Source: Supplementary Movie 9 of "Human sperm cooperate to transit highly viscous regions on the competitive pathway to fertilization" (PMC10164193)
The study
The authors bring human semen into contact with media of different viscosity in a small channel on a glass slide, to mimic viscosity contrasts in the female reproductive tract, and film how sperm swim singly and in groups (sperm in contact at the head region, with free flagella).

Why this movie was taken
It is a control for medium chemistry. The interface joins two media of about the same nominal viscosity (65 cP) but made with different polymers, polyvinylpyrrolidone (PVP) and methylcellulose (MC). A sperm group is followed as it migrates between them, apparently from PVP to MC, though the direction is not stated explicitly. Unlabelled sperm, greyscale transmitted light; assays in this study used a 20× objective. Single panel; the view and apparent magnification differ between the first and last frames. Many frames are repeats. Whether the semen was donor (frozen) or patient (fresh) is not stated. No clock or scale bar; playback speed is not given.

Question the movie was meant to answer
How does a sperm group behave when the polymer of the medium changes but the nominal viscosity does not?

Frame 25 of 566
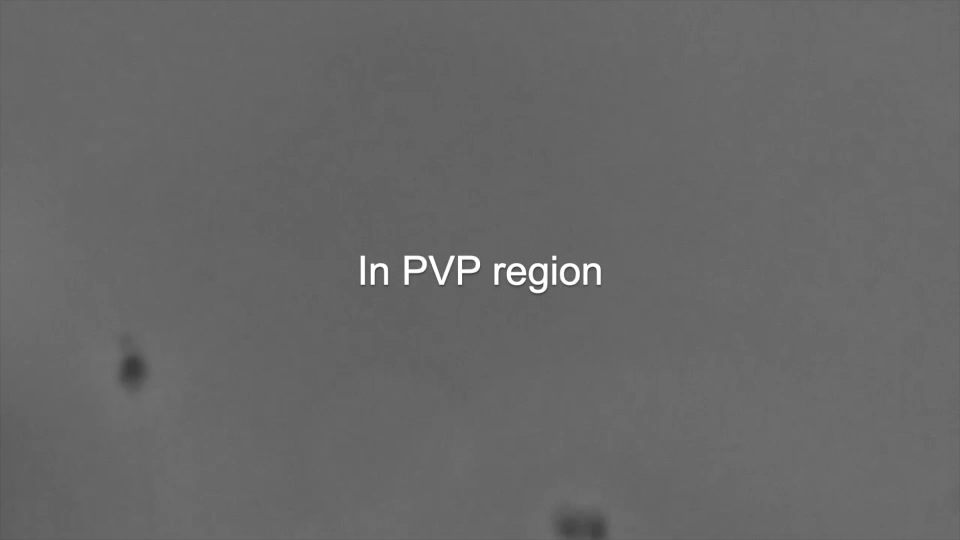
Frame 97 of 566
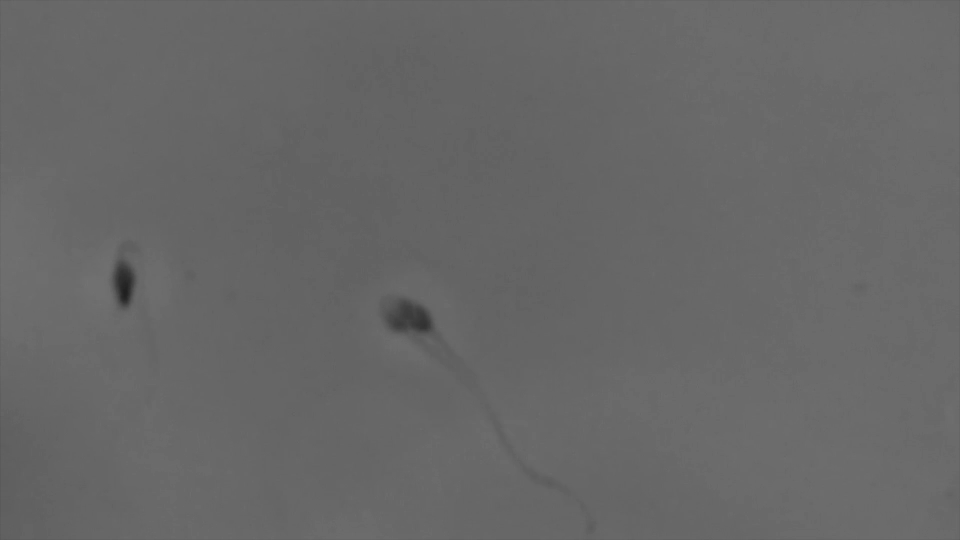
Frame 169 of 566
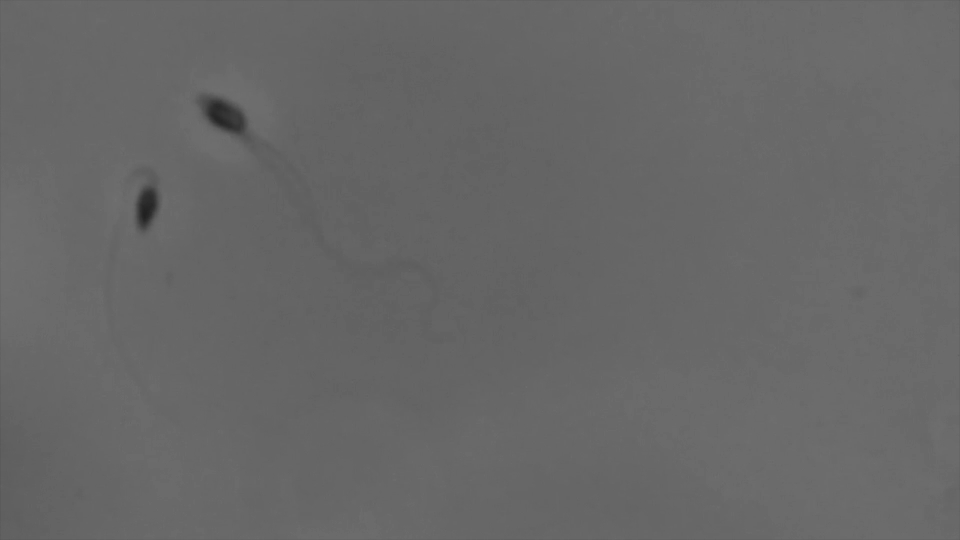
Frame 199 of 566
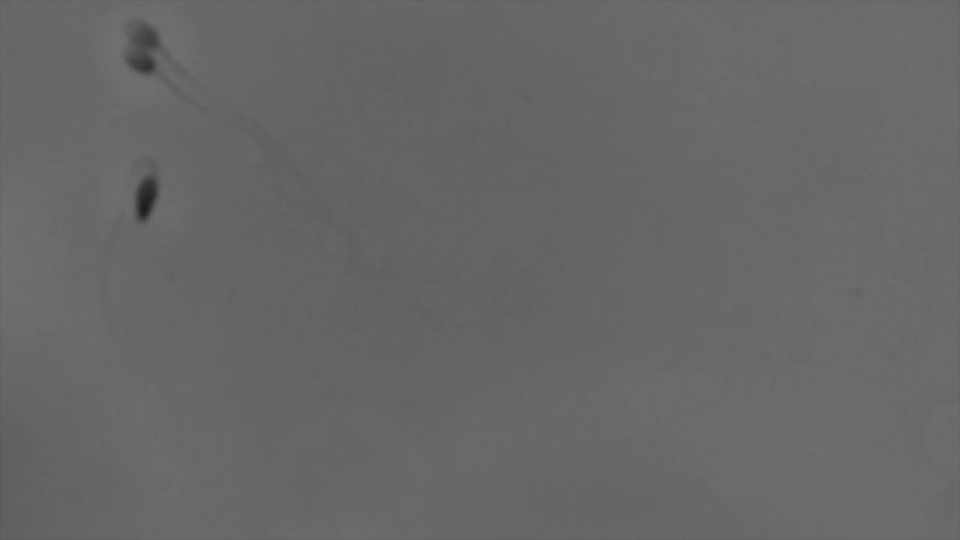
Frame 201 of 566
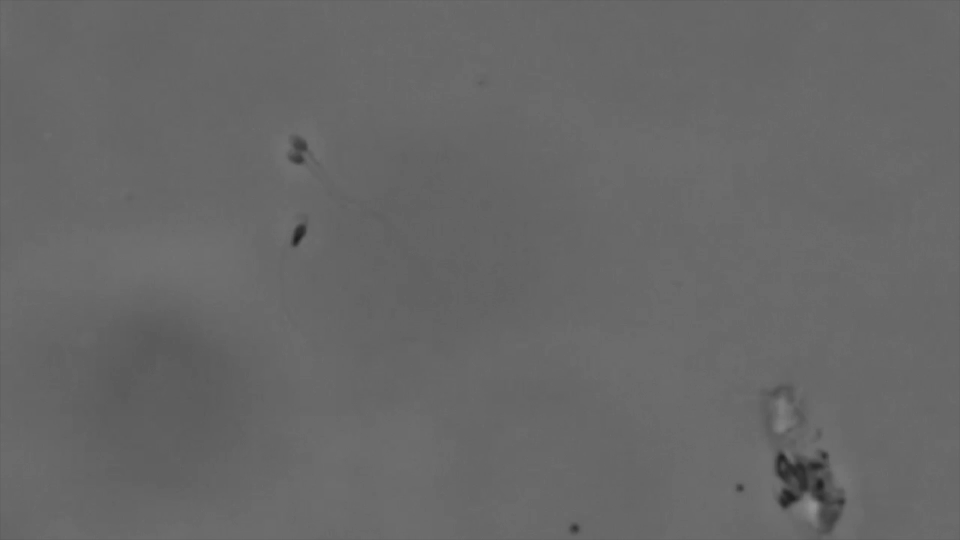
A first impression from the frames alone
The folded-neck sperm switches between rolling-and-moving and non-rolling-and-stopped states. Seen: this cell's progress is stepwise, not just weak. Against fixed specks or debris it moves fairly steadily in frames 25-150, when its head cycles between pale, broad and dark, narrow profiles (dark near 49, 97 and 146) and its leading loop cycles between hook and knob. From about 160 to 242 its head stays dark and narrow, the loop stays a hook, and it gains almost nothing. It moves again around 326-371 with a paler head, stops at 371-419 with a dark, narrow head, moves at about 421-455 as the head pales and the loop becomes a knob, then nearly stops by 468-483, dark again. Forward motion therefore goes with rolling, and arrest goes with one fixed edge-on orientation, in both labelled media. Inference: a folded tail may give net thrust only while the cell rolls, or one face may catch intermittently on a surface or polymer strand. The notes recorded a late burst, but not this repeated coupling across the whole movie.

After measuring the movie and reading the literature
Folded-neck sperm advances unevenly, mostly around turning over
In one human sperm with a folded neck, all four tracked turns from one side to the other came with forward movement, while three of six side-lying periods were clearly slow or stalled; what causes this is untested.

What counts against the finding comes first. It is one cell with four turns. Same-time correlations of speed with head darkness or with head-image change have the expected sign but do not beat circular shifts in either clip (p 0.07-0.25). Of six side-on dwells only three are clearly slow. At 83-104 the cell slows and then moves at 3.3 px per new frame with a dark, narrow head; at 235-248 it moves at 1.8, as fast as its slowest turn; 25-53 depends on which point is tracked. Frames 200-234 were not tracked.

What remains is real. The cell swims with its neck folded into a leading loop. I tracked its head against fixed specks or debris and re-aligned images to the head axis. In four of four intervals when the loop passes from one side to the other (54-83, 104-139, 327-367, 428-463) it gains 44-61 px, about a head length, at 1.8-3.05 px per new frame. In three dwells (139-199, 367-418, 463-484) it makes 0.07-0.66. The neighbouring pair keeps a steady pace through most of these frames, so drift, playback and editing do not explain it; the 256-322 stretch is an edited freeze and was left out.

Two corrections to the first reader: slow dwells occur on both mirror sides, loop left and loop right, not in one fixed orientation; and slowing generally starts before the head darkens while restarts begin before it pales, so 'arrest equals dark head' is too strict. Head wobble continues in the dwells, but beat frequency is not resolved.

The cause is untested. My preferred inference is that a folded, lopsided swimmer gets little net thrust while its fold lies in the image plane and gains ground around turning over. This fits known principles: mouse sperm progress through alternating side-lying episodes with non-progressive and progressive parts (PMC4354980), and in bovine sperm rolling permits progress while viscous PVP lowers roll frequency (PMC8387022). Sticking or friction when flat on a wall is the main rival, and nothing in a single focal plane separates the two. Whether the roll is continuous or rocking is also unresolved.

The source passages, Figs 1 and 3 and the supplement text do not describe this cell; Figs 2 and 4 concern other experiments and were not opened. No comparable cell was recognised in sparse frames of three other movies; two more were opened but not viewed. This is a single illustrative case of a known kind.

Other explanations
1. Intermittent sticking or wall friction while flat (about 30%). For: near-zero drift at 380-418 with wobbling head, abrupt restart, slowing before darkening; transient tethering known in mouse sperm. Against: happens on both sides; 160-199 still creeps. Not excluded, no height information; may act together with the first.
2. Beat weakening causes both stalls and failure to roll (about 12%). For: speed change leads the image change. Against: head wobble not reduced in dwells; beat frequency unresolved.
3. Editing, drift, focus or playback (about 3%). Against: drift subtracted, steady new-frame rate, steady pair. Darkness itself may partly report focus, which weakens darkness as a roll marker.
4. Local medium or interface effect (under 5%). Against: similar pattern in both labelled parts; pair unaffected.
5. Centroid geometry (under 3%). Against: steps add up and survive moving the tracked point, except 25-53, which does not survive.

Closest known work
Nearest: PMC4354980 (opened): mouse sperm; linear paths made of alternating left- and right-side episodes, each with a non-progressive then a progressive part, linked by rolling; sparse and aborted rolls; transient attachments. Same: two side-lying states, rolling between, episodic progress. Differs: normal-neck mouse sperm, not in thick polymer, path speed nearly constant, rolls tied to the beat, non-rollers circle.
PMC8387022 (opened): bovine sperm; rolling lets asymmetric beats progress, viscosity lowers roll frequency, 4% PVP slows non-rolling cells. Differs: no folded neck; non-rollers circle.
Left as new: only the instance, a folded-neck human sperm in 65 cP medium with slow dwells on both sides.
Abstract only: PMC4667638, intermittent 2D slither (there the flat mode swims); PMC6023239, alternating roll direction; PMC11092832, flagellum-surface friction.
No folded-neck case found in six searches.

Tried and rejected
One fixed arrest pose (rejected: both mirror sides). Dark, narrow head as a strict marker of arrest (rejected: 93-104, 235-248). Same-time correlation of speed with darkness or image change (fails circular-shift test in both clips). Lagged correlations are strong but untested for significance. Second speck for drift (low correlation, dropped). First clip B pair track (wrong start, redone). Roll handedness from knob darkness (ambiguous). Search for a like cell in other movies (none recognised, sparse sampling).

